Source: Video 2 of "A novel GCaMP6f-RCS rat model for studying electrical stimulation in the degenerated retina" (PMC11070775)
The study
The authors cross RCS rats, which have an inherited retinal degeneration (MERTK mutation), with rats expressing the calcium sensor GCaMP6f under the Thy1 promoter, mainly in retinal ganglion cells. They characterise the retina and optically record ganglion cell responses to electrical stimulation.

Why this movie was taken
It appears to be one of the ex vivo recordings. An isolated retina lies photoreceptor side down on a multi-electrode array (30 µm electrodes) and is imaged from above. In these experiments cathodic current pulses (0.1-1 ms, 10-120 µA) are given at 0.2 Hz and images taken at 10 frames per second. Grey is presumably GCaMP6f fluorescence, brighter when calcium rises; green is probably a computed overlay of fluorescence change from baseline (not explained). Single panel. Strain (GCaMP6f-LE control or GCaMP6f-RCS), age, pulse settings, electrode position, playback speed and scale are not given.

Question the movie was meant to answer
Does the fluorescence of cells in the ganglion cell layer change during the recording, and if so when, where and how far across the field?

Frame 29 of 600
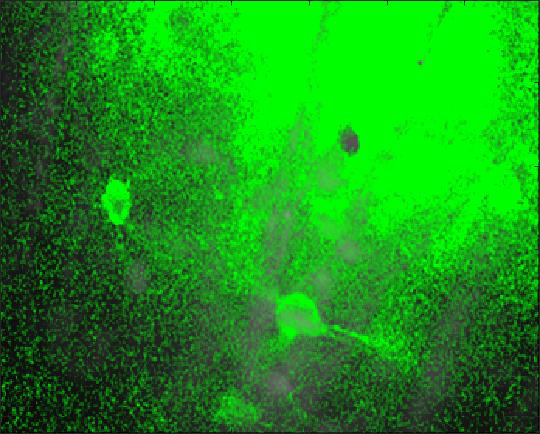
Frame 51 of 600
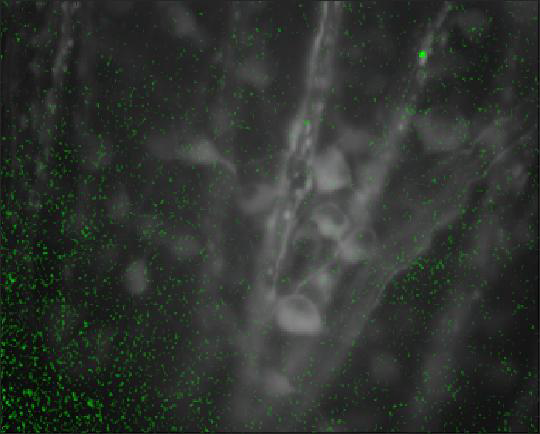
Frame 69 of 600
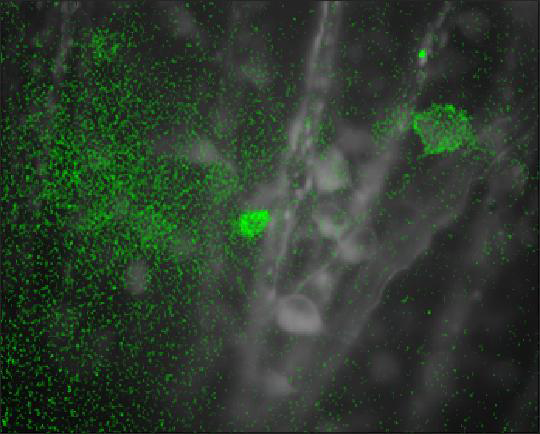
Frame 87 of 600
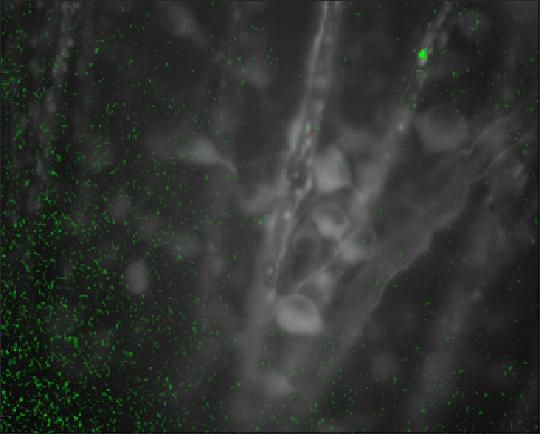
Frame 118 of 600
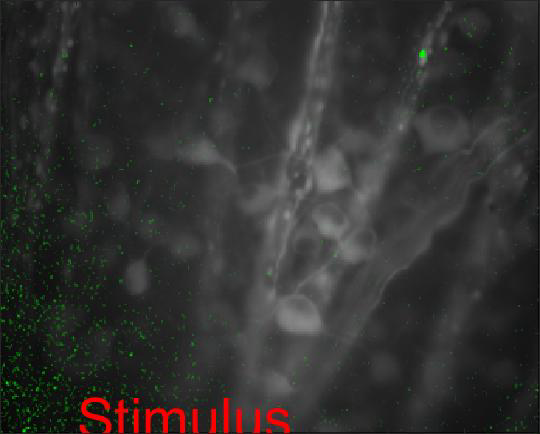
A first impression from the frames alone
Bursts fit an 11-frame grid that pulses may shift in phase. Seen, with timings from the notes and kymograph: weak activity at 6-8, pulse response after 18, and unmarked bursts at 29, 40 and 61-64 (peak 62) lie close to one grid (7, 18, 29, 40, 62), with only 51 silent. The next cycle would be about 73. Instead, after the pulse at 68, bursts come at 77, 88 and 99 with the same spacing but a new phase, and the faint event at 130 falls 11 frames after the response at 119. Inference: a network oscillator near 0.9 Hz (if 10 frames per second) already ran before the first pulse, skipped a beat at 51 and was phase-shifted by stimulation. This would make 61 part of the rhythm instead of an unpaired burst. Few events and overlay onsets limit confidence, and the first pulse may have matched the rhythm by chance.

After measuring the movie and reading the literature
Unprompted retinal bursts, but no proven resettable clock
Before and between the first weak electrical pulses, this one retina fired nine bursts with no pulse marked, often about 1.1 seconds apart if playback is 10 frames per second, but three pulses and nine irregular bursts cannot show that a clock was running or that pulses shifted it.

The test that matters cannot be run: a phase shift needs pulses at many phases, and this movie has three weak pulses among nine unmarked bursts. The period test that could be run came out against a single clock.

The bursts are real. Between the pulses at 18, 68 and 118 the ganglion cell layer lights up at 6, 12, 29, 40, 61, 77, 88, 99 and 130, outlining somata and dendrites in the larger bursts. The spacing is partly as described: 11.0 frames (29-40), 21.2 (40-61), 11.2 (77-88) and 10.8 (88-99). But the reader missed the burst at 12. The four chosen bursts fit an 11-frame grid (p about 0.01); adding 12 removes the fit (p 0.64-0.76), as does using all nine (p 0.74 or more). Five of eight intervals since the previous event are 10-11 frames, borderline once any interval is allowed (p 0.04-0.16). A near-regular tendency therefore remains possible.

The phase-shift claim has only three trials, with lags to the next burst of 9.4, 7.1 and 9.9 frames. Beats 51 and 110 are empty. No comparable field-wide burst follows pulses 4-12.

Space argues for several sources. Of 36 burst pairs, 23 have dissimilar maps (r<0.3), though 13 share territory and five do so strongly. Within the upper-left and upper-right territories only one of five successive intervals is near 11 frames. Four of nine bursts (6, 29, 61, 88) rise as a front over 0.6-1.3 frames, also without saturated tiles; three are almost simultaneous and two too small to judge. Pulse responses span 0.06-0.12 frame and repeat one map (r 0.92-0.96).

I read this as intermittent network bursts from several territories with a recovery time near one second (about 60%). That is inference: cell types, synapses and recovery were not tested. Against it, most tiles join successive large bursts, one low cell takes part in 77, 88 and 99, and 12 follows 6 by only 5.7 frames. Light onset may be the trigger.

Neither of the other two movies shows the rhythm, though both have unmarked activity. The text read does not mention it; Fig 7B-D shows uncommented off-pulse bumps, and Fig 8 and the supplement nothing. The nearest paper, PMC9676928, already reports that pulses synchronise spontaneous activity in rd10 mice. What remains is one further example of spontaneous bursting in one rat retina.

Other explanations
1. One oscillator near 0.9 Hz phase-shifted by pulses: about 8%. For: 29-40-(51)-61 and 77-88-99. Against: burst 12, silence at 51 and 110, unequal lags, 1 of 5 same-territory intervals, 3 pulses only.
2. A pulse restarts a burst train (excitable medium, no clock): about 12%. For: next burst 7-10 frames after 3 of 3 weak pulses. Against: no comparable field-wide burst after any of pulses 4-12; bursts also occur with no pulse.
3. Transient after the blue excitation light comes on, or light-driven rhythm in surviving photoreceptors: about 15% as the main cause, possible as a trigger of the best explanation. For: decline from frame 1. Against: light onset unknown. Not testable.
4. Display or acquisition artefact: under 3%. No repeated frames in the main movie; responses follow cells and dendrites; fronts survive removal of saturated tiles.
5. Chance spacing of nine bursts is not excluded (p 0.04-0.16) and is compatible with explanations other than rival 1.

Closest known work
Nearest: PMC9676928 (opened, passages): subretinal pulses synchronise spontaneous rhythmic firing of ganglion cell pairs in rd10 (23 pairs), with no consistent effect in wild type. Same: a pulse alters timing of later spontaneous activity. Differs: mouse, patch recording, repeated trials. What is left as new here is only a description: about 1 Hz multi-territory bursts by GCaMP in one rat retina; the re-timing is unproven.
PMC12112346 (opened, passages): RCS rat oscillations near 2 Hz, sporadic at 3 months, stronger later, in short periods. Differs: electrical recording, faster, older animals.
PMC3812233 (opened, passages): adult mouse retina with inhibition blocked has propagating calcium waves, mean 608 µm/s. Differs: drugs needed, mouse.
PMC4143350 (opened, passages): bleaching unmasks about 4.3 Hz rhythm in healthy mouse retina.
PMC4155782 (opened, passages): rd1 outer-retina calcium events mostly below 1 Hz.
PMC4709854 (opened, passages): 10 Hz (rd1) and 5 Hz (rd10) rhythms with multi-peaked responses to pulses.

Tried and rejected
Period search with and without frame 12, and interval shuffles with minimum separations of 4, 6 and 8 frames. Per-tile interval histogram: there is a 10-12 frame mode, which favours the reader, but tiles share the same few bursts and the low threshold admits noise, so it is not independent evidence. Earlier wording that bursts in general rise in different directions is narrowed to 4 of 9 after the saturation control. That control also found small gradients in evoked responses (span 0.06-0.12 frame, p down to 0.0005), so significance alone is not evidence of a wave. Green minus red is a saturating proxy, not raw fluorescence. Wave speed in µm/s: no scale, not claimed.

